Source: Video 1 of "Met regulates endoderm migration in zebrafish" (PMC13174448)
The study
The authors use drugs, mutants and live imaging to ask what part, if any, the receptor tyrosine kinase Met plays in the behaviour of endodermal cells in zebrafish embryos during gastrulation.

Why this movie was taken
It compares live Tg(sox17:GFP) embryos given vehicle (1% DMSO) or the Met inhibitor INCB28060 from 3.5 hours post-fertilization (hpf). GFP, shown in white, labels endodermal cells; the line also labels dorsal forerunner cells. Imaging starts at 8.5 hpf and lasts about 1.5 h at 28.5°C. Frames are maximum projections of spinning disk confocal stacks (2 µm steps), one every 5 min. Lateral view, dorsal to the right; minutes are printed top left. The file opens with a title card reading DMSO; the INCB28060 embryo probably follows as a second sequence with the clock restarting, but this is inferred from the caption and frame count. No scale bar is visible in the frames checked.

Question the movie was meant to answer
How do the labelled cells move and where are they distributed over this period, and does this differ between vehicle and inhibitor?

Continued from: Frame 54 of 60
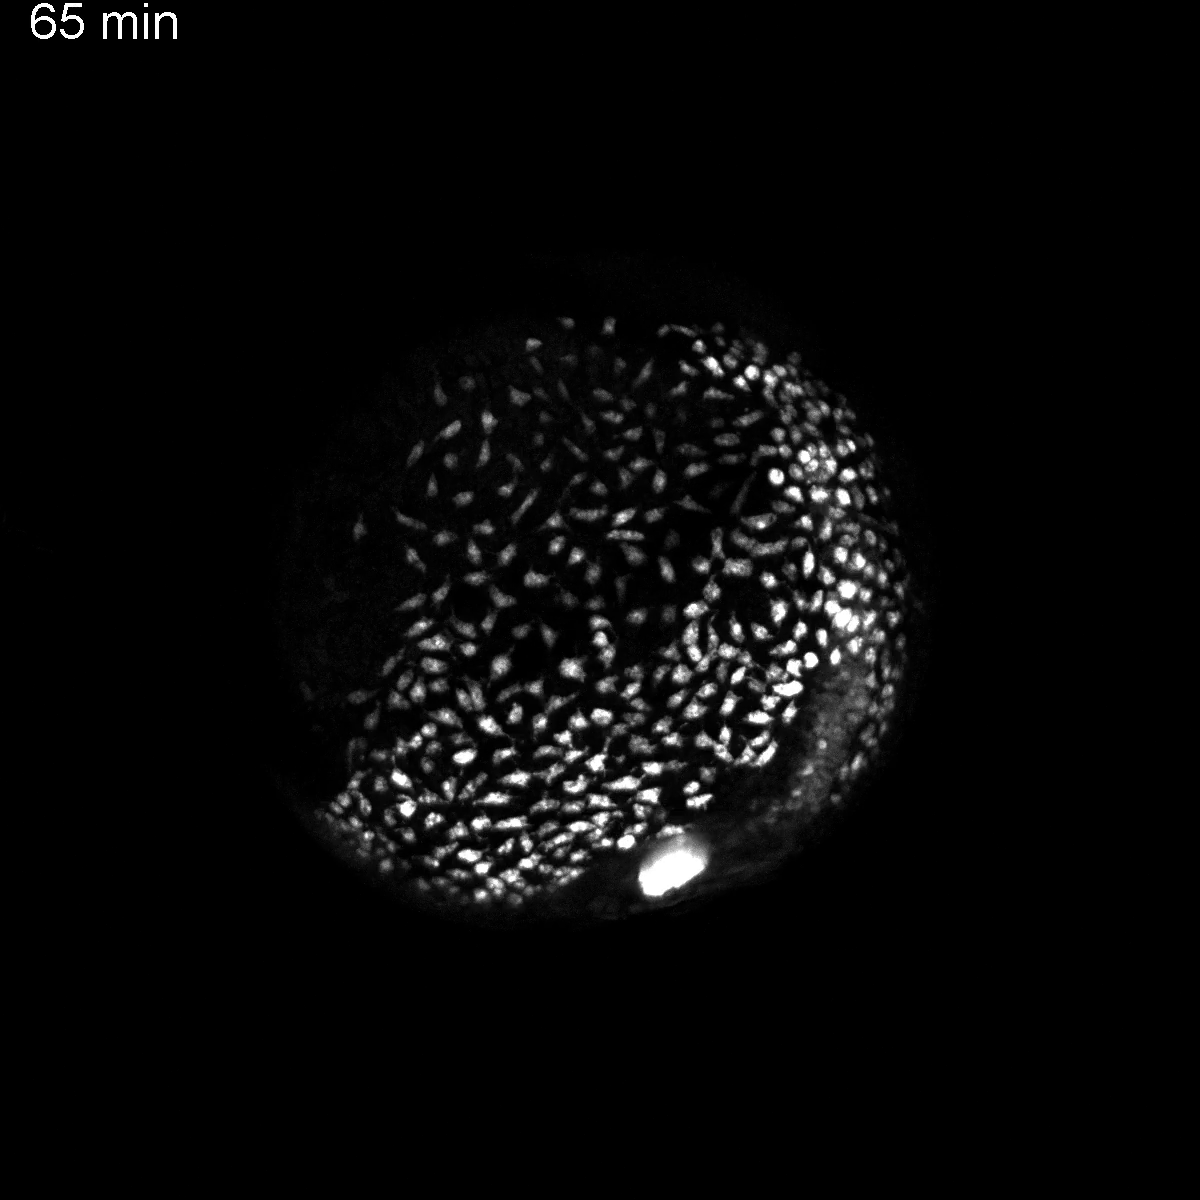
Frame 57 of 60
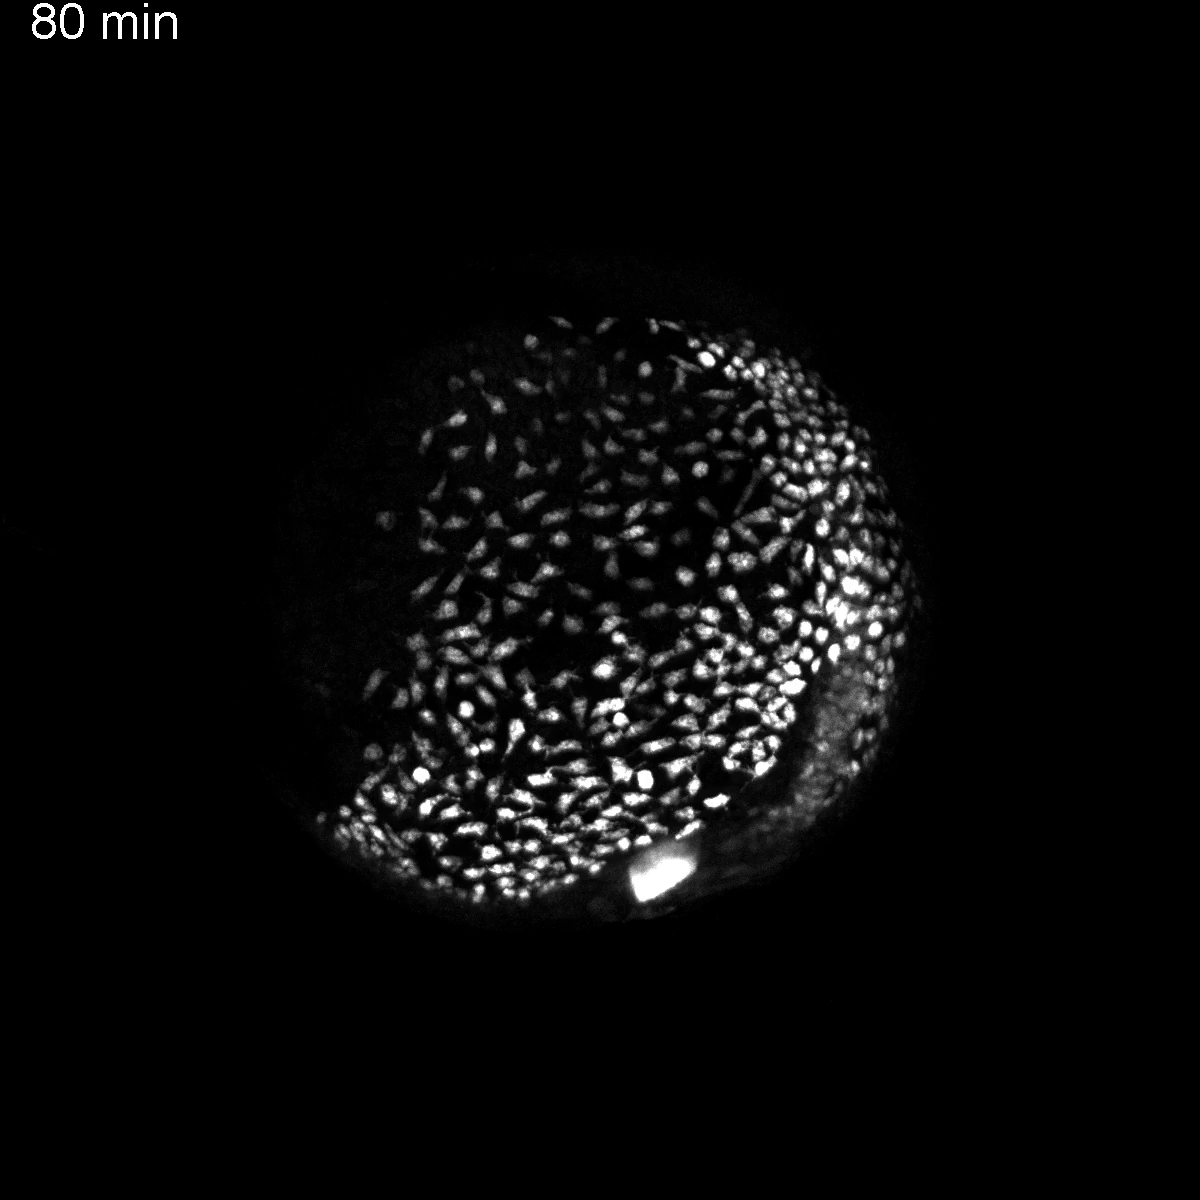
Met-inhibited endoderm converges faster still at about 9.8 hpf, approaching the vehicle's rate. The lone ventral straggler moves dorsally and slightly toward the animal pole in nearly even 5 min steps, now much longer than in the first 40 min, and the vegetal-half edge retreats with it. A strengthening guidance cue, carriage by mesoderm, or both therefore operate without Met kinase activity, if the drug is effective.

Beside the axial strip, cells advance less and crowd, and a few touch around small gaps, linked by thin processes, as some already did at 60 min. These may be early contacts that precede gut epithelium formation, or simply packing. Near the margin, cells stay mediolaterally elongated.

Proliferation continues: two flank cells that are rounded at 70 min become pairs by 75 min, while two others are rounded at 75 min and still unsplit at 80 min.

The presumed forerunner cluster keeps moving vegetally, a little more slowly, while its bright core shrinks and the blur on its animal side grows. This supports a deepening position under the advancing endoderm; its newly straight edges could reflect the limited imaging depth.

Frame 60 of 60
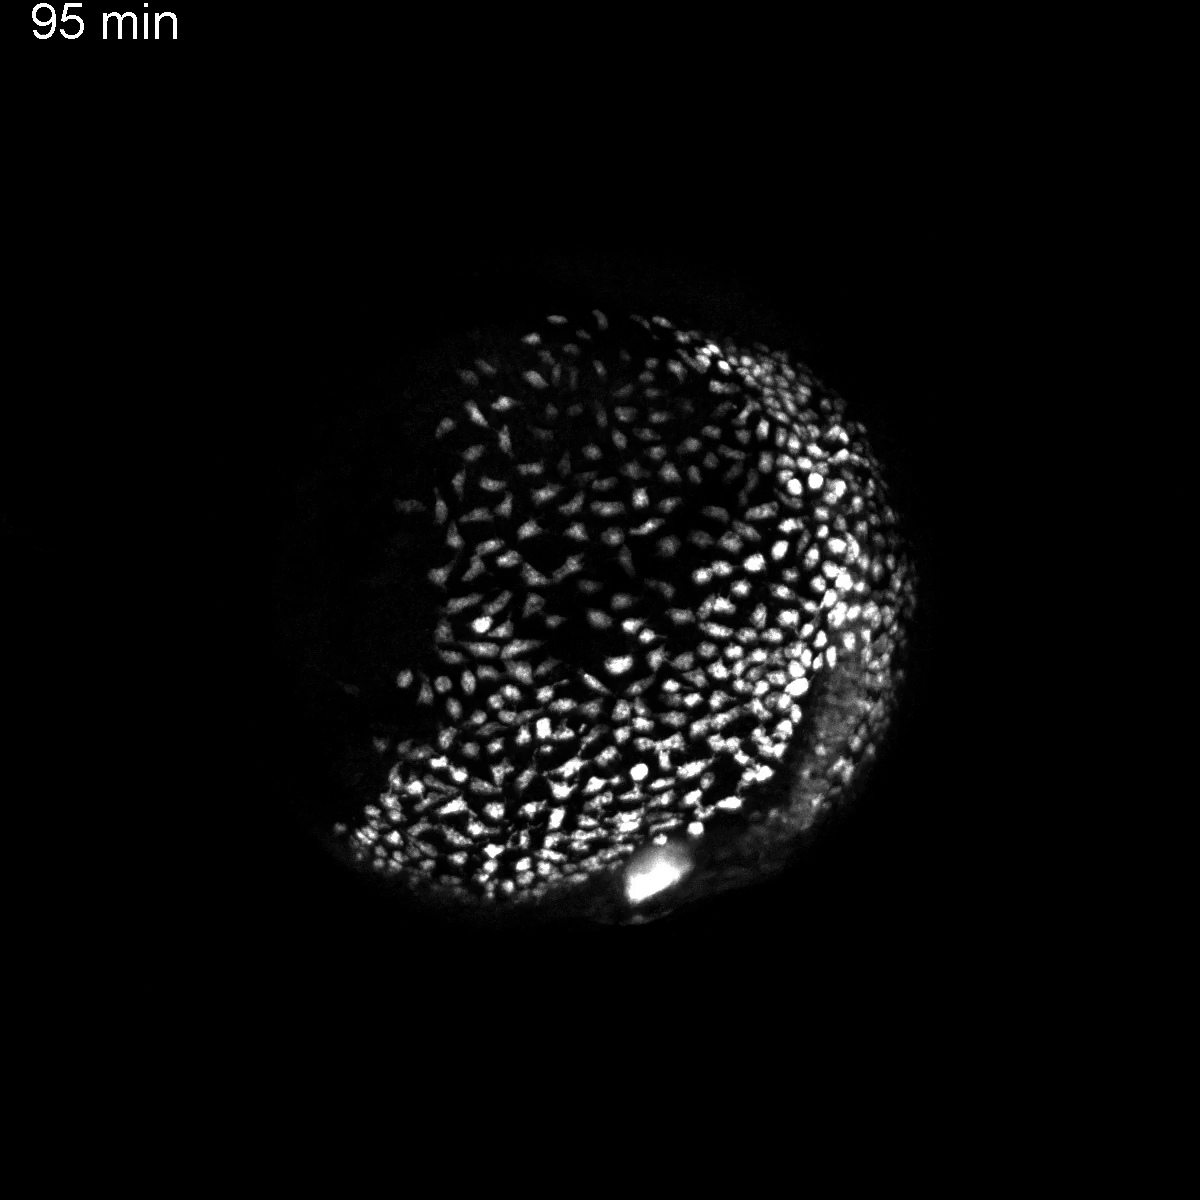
With Met kinase inhibited, the endoderm is still converging at the last time point, about 10.1 hpf, and its drift in the vegetal half now roughly equals the vehicle's. The lone ventral straggler keeps stepping dorsally and slightly toward the animal pole, and the vegetal-half ventral edge follows, with cells near the margin still mediolaterally elongated. That edge nevertheless ends farther ventrally, and flank cells more widely spaced, than in the vehicle embryo.

Beside the axial strip, the ring-like gaps seen at 80 min largely disappear by 95 min, as their cells regroup along the border. This favours transient packing over early epithelial assembly. Proliferation persists: three rounded cells divide by 85 min and another by 90 min.

The presumed forerunner cluster slows further and becomes more diffuse, perhaps as it lies deeper, though its fate is not resolved.

Both embryos show dispersed, protrusive, dividing cells converging most clearly in the vegetal half, so Met kinase activity is not strictly required for convergence, if the drug is effective. It may still matter: under inhibitor the cells started slowly and took less straight paths, and even in the last 45 min their net displacement lagged. A younger stage and a more dorsal view could mimic this, and one embryo per condition cannot decide.

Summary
Zebrafish endoderm gathers dorsally as a population of separate, crawling and dividing cells, probably combining their own migration with carriage by converging mesoderm. In the vehicle embryo, *sox17*:GFP cells were already dispersed at 8.5 hpf. Over the next 95 min convergence accelerated: dorsal drift in the vegetal mid-flank more than doubled, isolated ventral cells took longer steps on almost straight paths, and mid-lateral cells packed closely without forming a sheet. Cells near the margin also moved vegetally, as expected if epiboly and axial extension accompany convergence.

The Met-inhibited embryo also began with a large, dispersed population. Its cells moved as actively but drifted dorsally only about half to two-thirds as fast at first, then sped up to nearly the vehicle's rate by 80–95 min. They kept thin processes, elongated near the margin and divided throughout. The presumed forerunner cluster moved vegetally in both embryos: in the vehicle it dimmed early, then reappeared from about 65 min as a deep glow beneath marginal endoderm; under inhibitor it stayed bright, slowing and blurring late.

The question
The movie answers partly. In both embryos, endodermal cells are spread across the flank and converge dorsally, most clearly in the vegetal half (vehicle, frames 11–30; inhibitor, frames 41–60), so inhibition does not block dispersal or convergence. The movement does differ. In the vegetal-half flank over the first 45 min, net displacement was 0.70 of path length under inhibitor and 0.88 in vehicle, with equal path lengths; over the last 45 min it was 0.89 and 0.96. The inhibited population behaves as if delayed by some 20–30 min.

Distribution differs too: inhibited cells begin farther ventrally across the mid-flank, end farther ventrally, and remain more widely spaced. Part of this offset probably comes from mounting, since the inhibited embryo's axial strip faces the viewer. With one embryo each, unmatched stage and view, and no visible proof of target inhibition, a drug effect on speed or persistence is plausible but not established. Untreated wild-type and heterozygous embryos filmed in the same study vary in early drift, and one heterozygote drifted even more slowly at first, although none wandered as much.

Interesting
1. Convergence starts vegetally and spreads. In the vehicle, cells near the margin drift dorsally first; those just animal to mid-flank barely drift at 8.5 hpf but move almost as fast as their vegetal neighbours by 10 hpf, while the animal-most border never converges. Guidance or mesoderm flow may differ along the axis. I am fairly confident of the pattern, not its cause. Tracking endoderm and mesoderm together, with and without Cxcr4a, would test this.

2. Inhibited cells are motile but less persistent, and are often spindle-shaped and widely spaced where vehicle cells are broad and packed. Met could sharpen directionality or contact behaviour, since *met* is expressed across the migrating endoderm [PMC13344959]. Stage, viewing angle and dimmer labelling are alternatives, so confidence in a drug effect is moderate at best. Tracks from many stage-matched embryos, plus *met* mutants, would test it.

3. The forerunner cluster's greater brightness under inhibitor is more likely a matter of view or stage than delayed movement, because the vehicle cluster never vanished. Confidence in a drug effect is low. Dorsal-view imaging against the blastoderm margin, then scoring Kupffer's vesicle, would separate these explanations.

